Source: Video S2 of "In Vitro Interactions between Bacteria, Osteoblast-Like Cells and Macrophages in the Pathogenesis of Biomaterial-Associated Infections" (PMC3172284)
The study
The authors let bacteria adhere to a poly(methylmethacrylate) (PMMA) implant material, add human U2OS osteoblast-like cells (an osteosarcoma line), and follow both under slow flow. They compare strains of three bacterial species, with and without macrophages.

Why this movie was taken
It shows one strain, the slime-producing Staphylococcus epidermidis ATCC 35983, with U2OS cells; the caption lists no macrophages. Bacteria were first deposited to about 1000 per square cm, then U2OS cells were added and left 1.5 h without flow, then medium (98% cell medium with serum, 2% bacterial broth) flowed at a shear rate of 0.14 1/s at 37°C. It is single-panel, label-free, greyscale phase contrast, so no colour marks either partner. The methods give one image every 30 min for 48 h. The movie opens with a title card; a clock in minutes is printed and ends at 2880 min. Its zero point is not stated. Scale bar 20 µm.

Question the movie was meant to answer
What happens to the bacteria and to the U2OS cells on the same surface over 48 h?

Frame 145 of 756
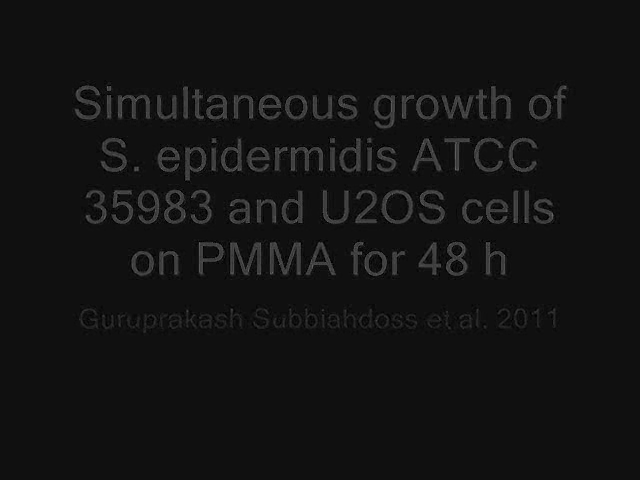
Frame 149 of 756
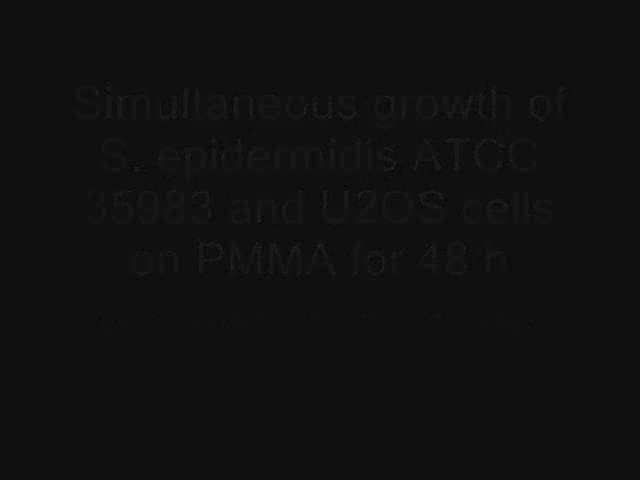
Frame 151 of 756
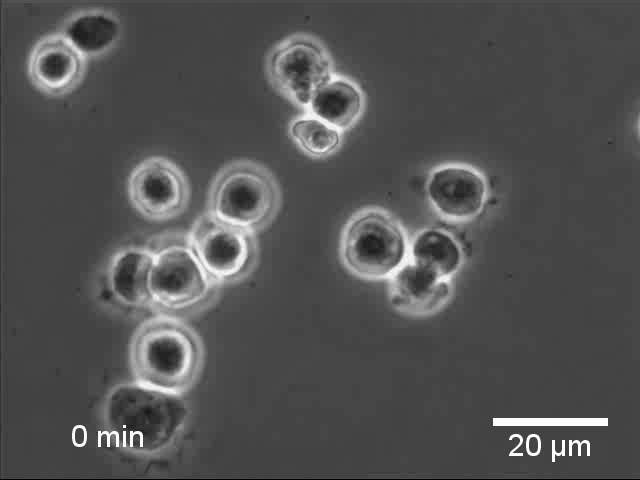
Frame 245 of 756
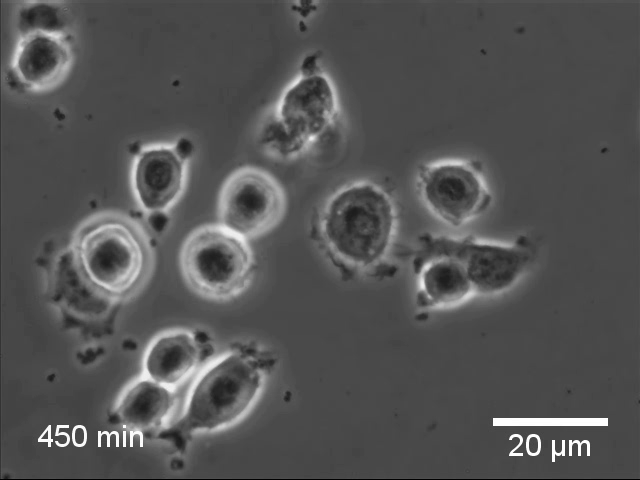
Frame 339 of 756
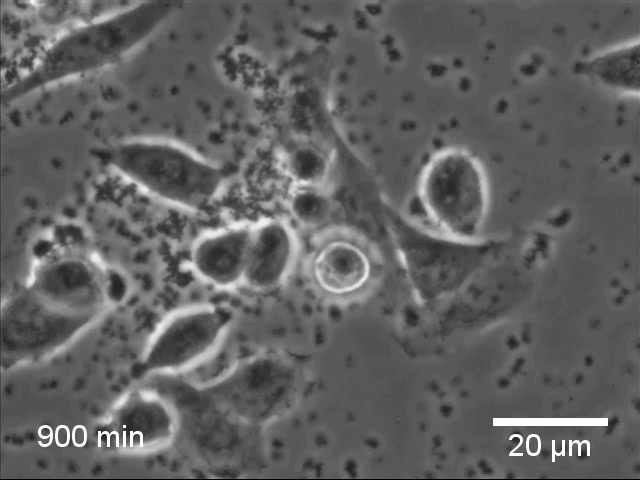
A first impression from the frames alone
Dark coccus-like clumps collect at the tips and corners of spreading U2OS cells. Seen: at 120 min several cells have a rim studded with dark specks while the plastic is sparse. At 420-510 min the upper left cell carries compact dark clumps at its corners, and at 810-930 min the lower left spindle has a dark clump at each tip. The notes read the ragged margins mainly as actin protrusions. The clumps are as dark as free clusters on the plastic, so some may be bacteria. Established knowledge: cell tips are sites of strong adhesion and matrix assembly, and S. epidermidis can bind fibronectin. Inference: U2OS cells may sweep up or concentrate bacteria at their adhesive tips, so early bacterial load could depend on the human cells. Stubby protrusions or membrane debris remain possible.

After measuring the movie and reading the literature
Dark cell corners are probably not captured bacteria
Dark knobs at the corners of spreading bone-like cells look like clumped bacteria, but similar knobs occur in the paper's bacteria-free control picture and do not build up over time, so most are probably the cells' own edge or debris, although unlabelled images cannot identify any single knob.

Whether the dark knobs on these U2OS cells are bacteria cannot be settled here: nothing is labelled, and the picture changes only about hourly, too slowly to watch a bacterium being swept to a tip.

The knobs themselves are real. From 60-90 min several cells have lobed rims; at 420-510 min the upper-left cell has a dark body at each of three corners, and around 810-930 min the lower-left spindle has one at each end.

Appearance does not identify them. I first thought that they were smoother and paler than bacteria. A pooled comparison corrects this. Large knobs (n=12) match large free objects (n=12) in darkness. Small knobs (n=12) have paler minima than small free objects (n=72), but a quarter of the free objects fall in the knob range, and against their immediate surroundings knobs are at least as strong. Outline solidity does not differ significantly. This counts against my reading, and I have lowered its probability.

What remains favours the cell's own edge. The paper's one bacteria-free still, Fig. 1A-a, has dark margin clumps on about 4 of 11 cells or groups by eye, at low resolution and 18 h; some look granular, so debris is also possible. In the S. aureus movie about 6 of 12 cells already carry such bodies in the first image, with about ten free specks in view. Corner bodies on the one cell followed shift or vanish between images, and the right cell's lobe does not accumulate. In the S. aureus movie a free colony enlarges about tenfold while 13 knob sightings show no increase, but these are different bodies, another free speck there barely grows, and the main-movie bacteria grow slowly, so this is supporting evidence only. Published label-free work shows cells spreading by several short lamellae with concave edges between (PMC6310885).

I judge 'mostly not bacteria' about 0.8 likely for early bodies, with own-margin protrusions at about 0.65. Some later cocci probably do touch cells: resolved cocci lie beside one lower-left cell, and one chain lies below one retracting tip. Capture is unproven: no bacterium was followed, aggregates also come and go on open plastic, and my near-cell enrichment, though above one, is contaminated by protrusions.

The literature allows capture (fibrillated fibronectin, PMC9302970; monolayer edges, PMC10710423) but also reports very low S. epidermidis adhesion to osteoblasts (PMC3696042). The finding is most likely ordinary cell morphology. A bacteria-free movie with the same optics, plus a bacterial label, would settle it.

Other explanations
1) Mixed: mostly own margin, with some real cocci touching, especially after 450 min, about 0.6 that at least a few are cocci (compatible with the best explanation). FOR: resolved cocci beside one lower-left cell at frames 261-273 and a chain below one retracting tip at 273; granular clumps at cell ends late in S1; local contrast equal to bacteria. AGAINST for the early bodies: bacteria-free still. 2) Most bodies are bacteria held at adhesive corners, about 0.15 to 0.2. FOR: darkness and outline overlap; crude near/far ratio about 2 to 5. AGAINST: bacteria-free still, early presence while free bacteria are sparse, no accumulation. 3) Active sweeping or concentration by cells, about 0.05: 0 bacteria followed from plastic to a tip; dense patches between central cells may be growth or re-landing, as a free aggregate appeared at frame 247 and was gone at 261. 4) Membrane or cell debris stuck at margins, about 0.15: the control still has a dark granular clump lying free and granular clumps on cells, so debris is better supported than I first judged. 5) Pure halo artefact, under 0.03: bodies change shape and lie outside cell bodies.

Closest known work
Nearest opened: PMC6310885 (passages), label-free spreading of trypsinised fibroblasts and cancer cells; about 60% spread anisotropically by several short lamellae separated by concave edges. Same: lobed, multi-corner margins. Differs: not U2OS, no bacteria, minutes to about 3 h. PMC10710423 (passages): bacteria adhere near outer edges of confined monolayers, linked to collagen IV; methods use S. aureus and E. coli. Same: edge preference. Differs: monolayer edge, not tips of single cells, not S. epidermidis. PMC9302970 (passages): S. epidermidis Embp binds fibrillated, not soluble, fibronectin. PMC5723312 (passages): review; S. epidermidis uptake by such routes disputed. PMC3696042 (passages): S. epidermidis adheres to cultured osteoblasts at an extremely low rate. PMC8524341 opened, no match to my terms. Left as new: nothing demonstrated; only the untested idea of S. epidermidis held at tips of single cells. Nine searches (titles and abstracts) found no report of it.

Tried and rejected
My first darkness and smoothness arguments: rejected as discriminators. They rested on one free group; the pooled test shows overlap, no significant solidity difference, and equal or stronger local contrast for knobs. Near/far enrichment and automated margin-body counts (27 at frame 173, 39 at 309): contaminated by protrusions, internal texture and nuclei of rounded cells. Growth test in the main movie: weak, reference grows slowly. S1 growth test: kept as supporting only. S3: contrast and crowding. A check's script failed and was rerun as a check. By-eye counts in S1 and Fig. 1A-a were not blinded.

